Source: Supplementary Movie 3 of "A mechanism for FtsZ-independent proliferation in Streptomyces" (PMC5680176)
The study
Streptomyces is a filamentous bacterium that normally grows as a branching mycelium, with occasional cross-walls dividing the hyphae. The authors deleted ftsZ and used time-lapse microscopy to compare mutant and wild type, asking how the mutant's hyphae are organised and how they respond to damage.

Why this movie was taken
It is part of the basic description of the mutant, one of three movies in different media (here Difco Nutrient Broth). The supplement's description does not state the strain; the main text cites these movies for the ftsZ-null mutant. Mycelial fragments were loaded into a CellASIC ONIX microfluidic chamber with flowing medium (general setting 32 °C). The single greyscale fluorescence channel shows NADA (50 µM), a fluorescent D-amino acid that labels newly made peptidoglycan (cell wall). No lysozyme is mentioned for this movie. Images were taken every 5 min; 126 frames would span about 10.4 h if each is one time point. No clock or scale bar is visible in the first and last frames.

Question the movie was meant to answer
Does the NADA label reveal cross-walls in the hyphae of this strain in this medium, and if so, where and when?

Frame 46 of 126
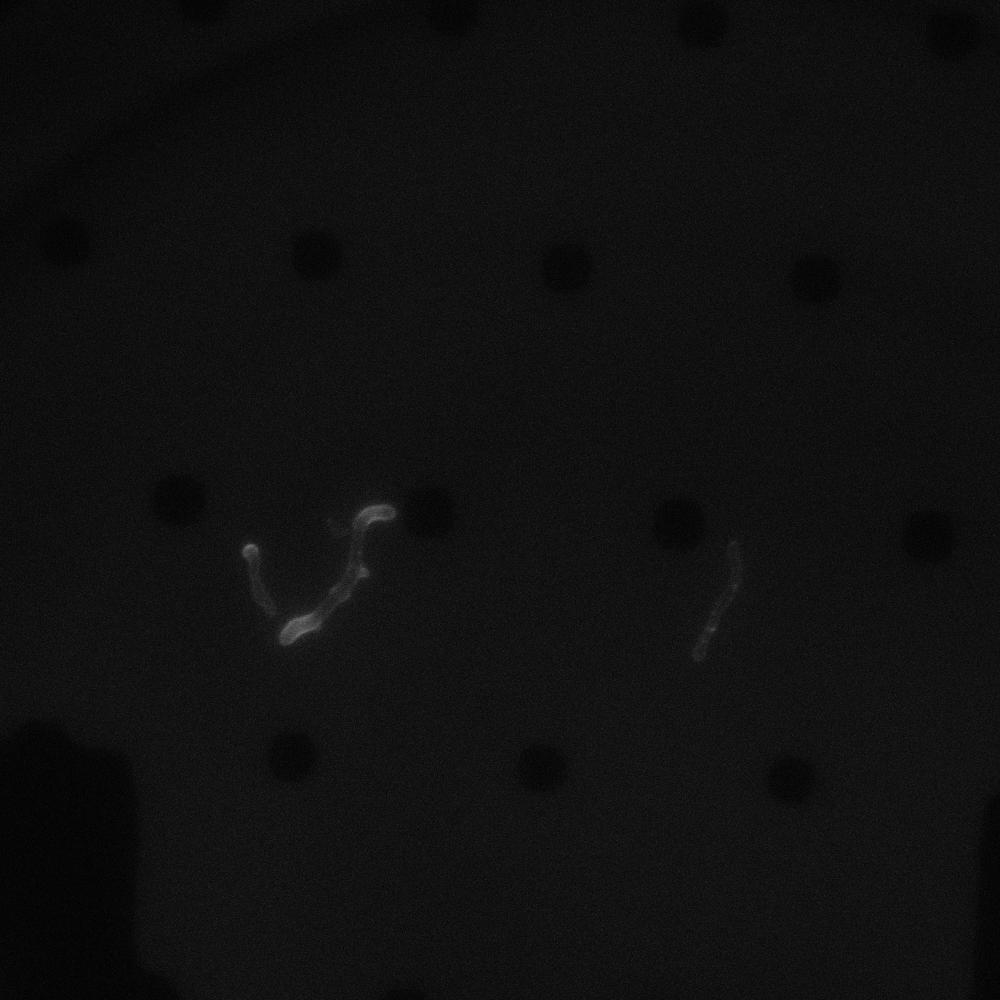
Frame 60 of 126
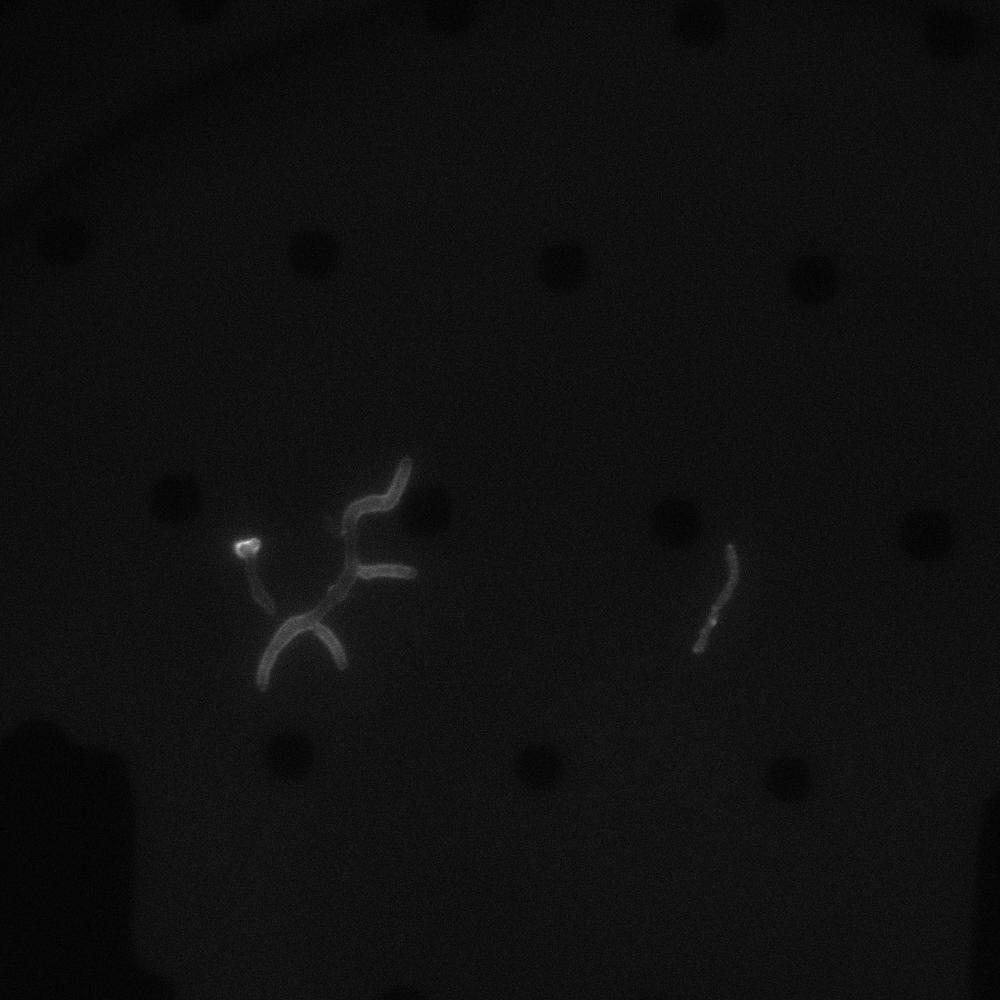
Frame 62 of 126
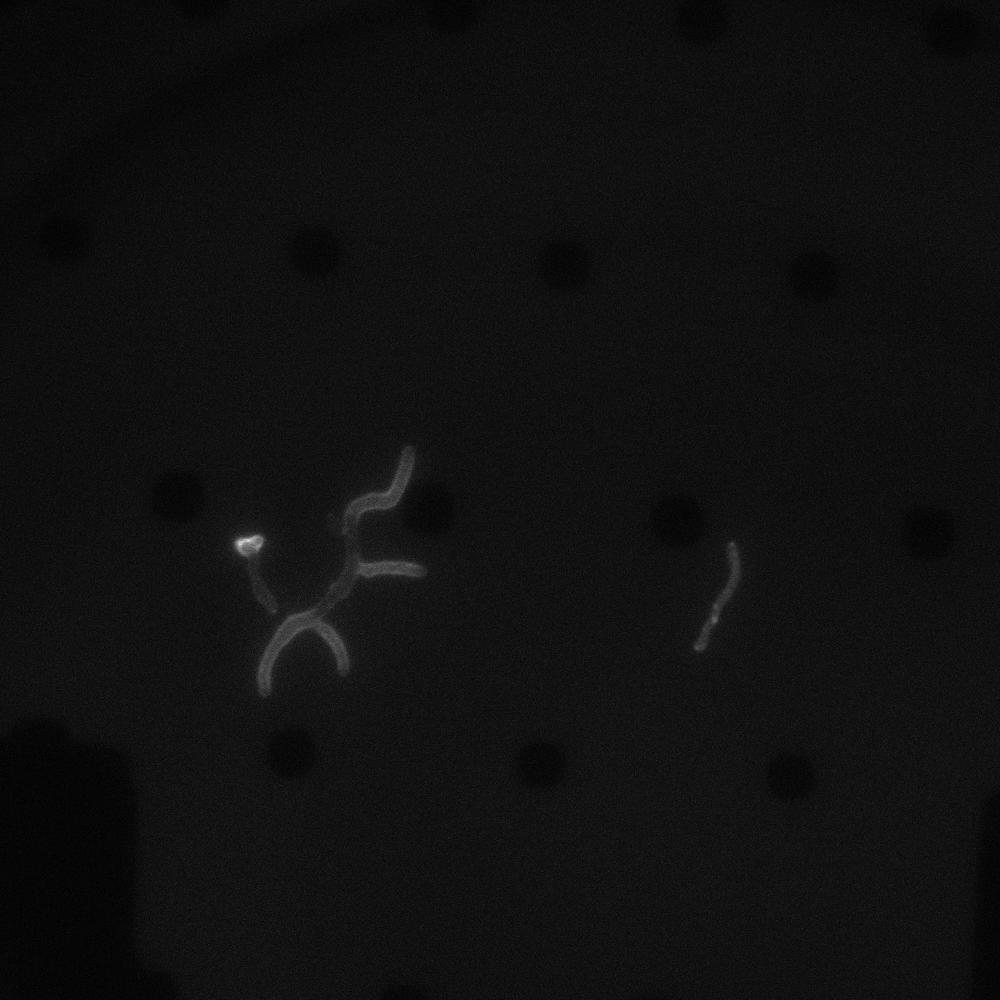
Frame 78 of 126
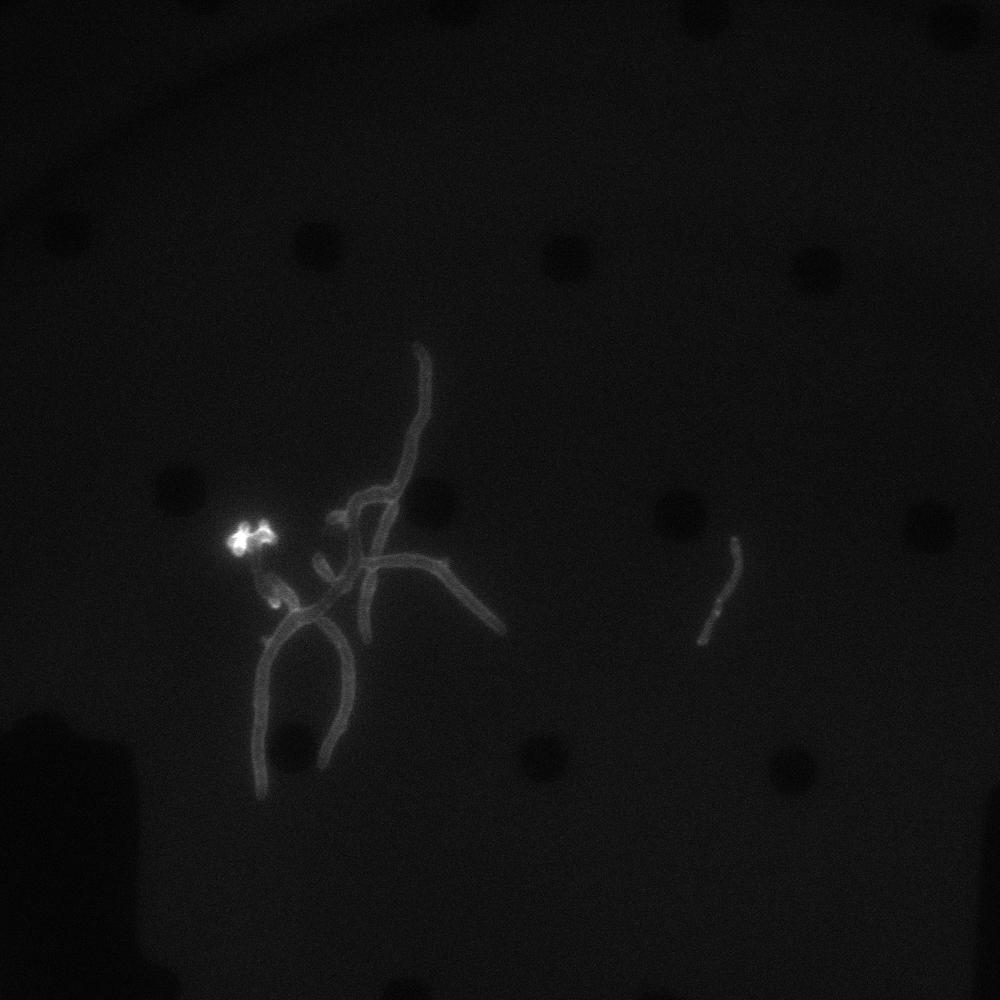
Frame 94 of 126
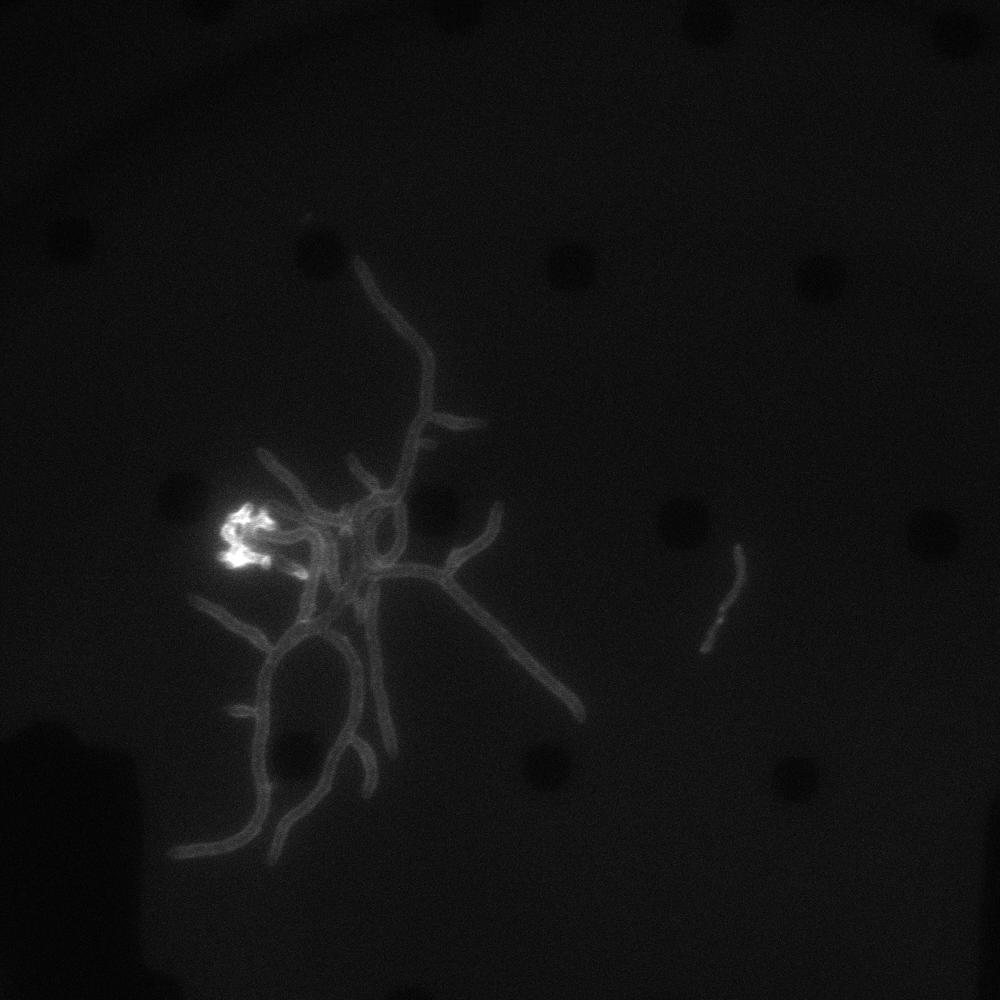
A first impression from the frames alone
One damaged fragment turns a single swollen end into a many-poled, intensely labelled cluster that later makes finger-like hyphae. Seen: one end swells into a bulb by about frame 46, becomes lobed by frame 60 and multi-lobed by frames 76-101, then resolves into several curved fingers by about frames 111-126. Its stalk stays dim and hardly lengthens. The fingers remain much brighter than mycelial hyphae in the same medium, even after they take on tubular form. Inference: the fragment may have lost control of pole number, with many DivIVA clusters competing, or it may have altered wall trimming or exchange, perhaps after damage. The persistence of the bright state in new fingers suggests a lasting physiological or genetic difference rather than only early wound repair. Only one such cell is seen.

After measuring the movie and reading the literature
Bright many-fingered regrowth of one hyphal fragment
One broken piece of a filamentous bacterium regrew as a swollen end that split into many slow, brightly wall-labelled fingers; the shape is already in the paper, including in wild type, and slow growth explains only part of the brightness.

When a Streptomyces hypha breaks, a surviving piece must make new growing tips. Here two neighbouring fragments start with similar faint wall label. One becomes a normal mycelium. The other, a single case, makes a bright cap (f36), a round bulb (f43-47), two lobes (f58-62), a knot of lobes (f76-101) and many fingers (f109-126) on a dim stalk. The first reader saw this correctly but missed that the opposite end also brightens and grows from about f65.

The brightness is real. One cleanly separated finger has the width of a normal hypha (about 13.5 px) and two resolved walls, yet is about 4-5 times brighter than hyphae in the same frames. Background is constant, no frames are duplicated and saturation is minor by the end. Piling contributes at the compact stage.

The obvious ordinary explanation is slow tips: wall that is laid down slowly could collect more label per length. It is only part of the answer. Finger tips advance at about 2.3 px per frame against 7.5 for later normal tips, and in the normal colony slower tips are brighter (Spearman -0.78, 42 intervals from 5 tips). But at matched speeds below 3.3 px per frame, all 10 finger intervals (median about 120) exceed all 6 normal ones (median 49). The normal slope is -0.45, not -1, the fingers show no clear inverse trend among themselves, and the normal slow tips are earlier in the movie. Speed times brightness still differs 1.6-fold. Movie 1 gives one arm that dims from 145 to 90 and then stops dimming. The cluster's area doubles about as fast as the mycelium's, so growth appears shared among more tips; its total label rises faster. An excess of roughly 1.6-2.4-fold therefore remains, which altered trimming, exchange, synthesis or glow from neighbours could supply.

The shape is not new. The paper counts bulging followed by branching in 26 of 128 regrowing mutant fragments, shows DivIVA at such tips and shows multi-budded ends, clearest in wild type. Of five movies opened, wild-type Movie 35 repeats the whole sequence, so the form does not need loss of ftsZ. DivIVA overproduction is reported to give swollen tips and hyperbranching, but DivIVA was not imaged in this cell.

What remains new is one observation: unusually strong label in one cluster, only partly matched by slow growth. Loss of pole control, damage as the trigger and inheritance are all untested. A short NADA pulse on speed-matched tips, with z-stacks and DivIVA imaging, then regrowth of such clusters, would decide.

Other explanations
1. Extra incorporation or retention of label (altered trimming, exchange or synthesis) as a real second factor: about 45%, overlapping with the best explanation. For: speed-matched 2.4-fold excess, faster rise in total label, both ends of the fragment bright. Against: dim stalk, so not a change over the whole old wall; neighbour glow and overlap may inflate fingers; no enzyme or genetic test; 1 cell.
2. Heritable genetic difference: about 7%. For: bright from f36 to f126 (about 7.5 h) and in new fingers. Against: similar label to its neighbour at f26 (by eye); shape also occurs in wild type; inheritance untested.
3. Out-of-plane piling as sole cause: under 5%. For: the lobed stage overlaps. Against: fingerR (1 finger cleanly measured) has normal width and resolved walls yet is about 4-5 times brighter. No z-stack, so thickness in depth is not excluded as a contributor.
4. Gain, scaling or saturation: under 2%. Against: normal hyphae stay dim in the same frames.
5. Crowding slows the tips: compatible, untested. A bright object in the main colony's crowded centre (peak 100 at f103, 217 at f126) could be a slow or a vertical hypha; its origin could not be traced.

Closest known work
Nearest: PMC5680176 (source, opened): same regrowth class, same strain and device, mutant and wild type, DivIVA at each pole. Left as new: only the several-fold brighter label in 1 such cluster and its partial relation to tip speed.
PMC13432765 (opened in passages): states that DivIVA overproduction gives swollen tips and hyperbranching, and shows hyperbranching and bulging in strain 65α. Similar shape; genetic cause, no D-amino-acid intensity in the passages seen.
PMC4751497 (opened in passages): DD-carboxypeptidase mutant of S. coelicolor with over-swollen germinating spores; links swelling to trimming, but spores, BODIPY-vancomycin, no NADA.
PMC3297577 (abstract only): new DivIVA foci break off from tip foci; a possible source of many poles.
PMC6131605 (abstract only): NADA insertion in E. coli depends on which transpeptidases act.

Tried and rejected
Slow tips as the whole cause: not supported (speed-matched excess 2.4-fold; slope -0.45, not -1). My earlier wording that slowness 'largely' explains the brightness is withdrawn.
Piling as sole cause: rejected by one isolated normal-width finger. Gain change and splicing: rejected. Shape specific to loss of ftsZ: rejected by wild-type Movie 35 and Supplementary Fig. 7c,d.
Results that conflict or do not help: fingerR profile peak rose 105 to 162 (f118-126), but its tip measure did not (131, 133, 115). The Movie 1 arm dimmed 145 to 99 to 90 but then read 93 although still lengthening. Movie 1 and 2 peaks saturate and show no usable fade. FingL118 width (20.8 px) merged two fingers and was discarded. Some hand-placed points missed a hypha and were not used.

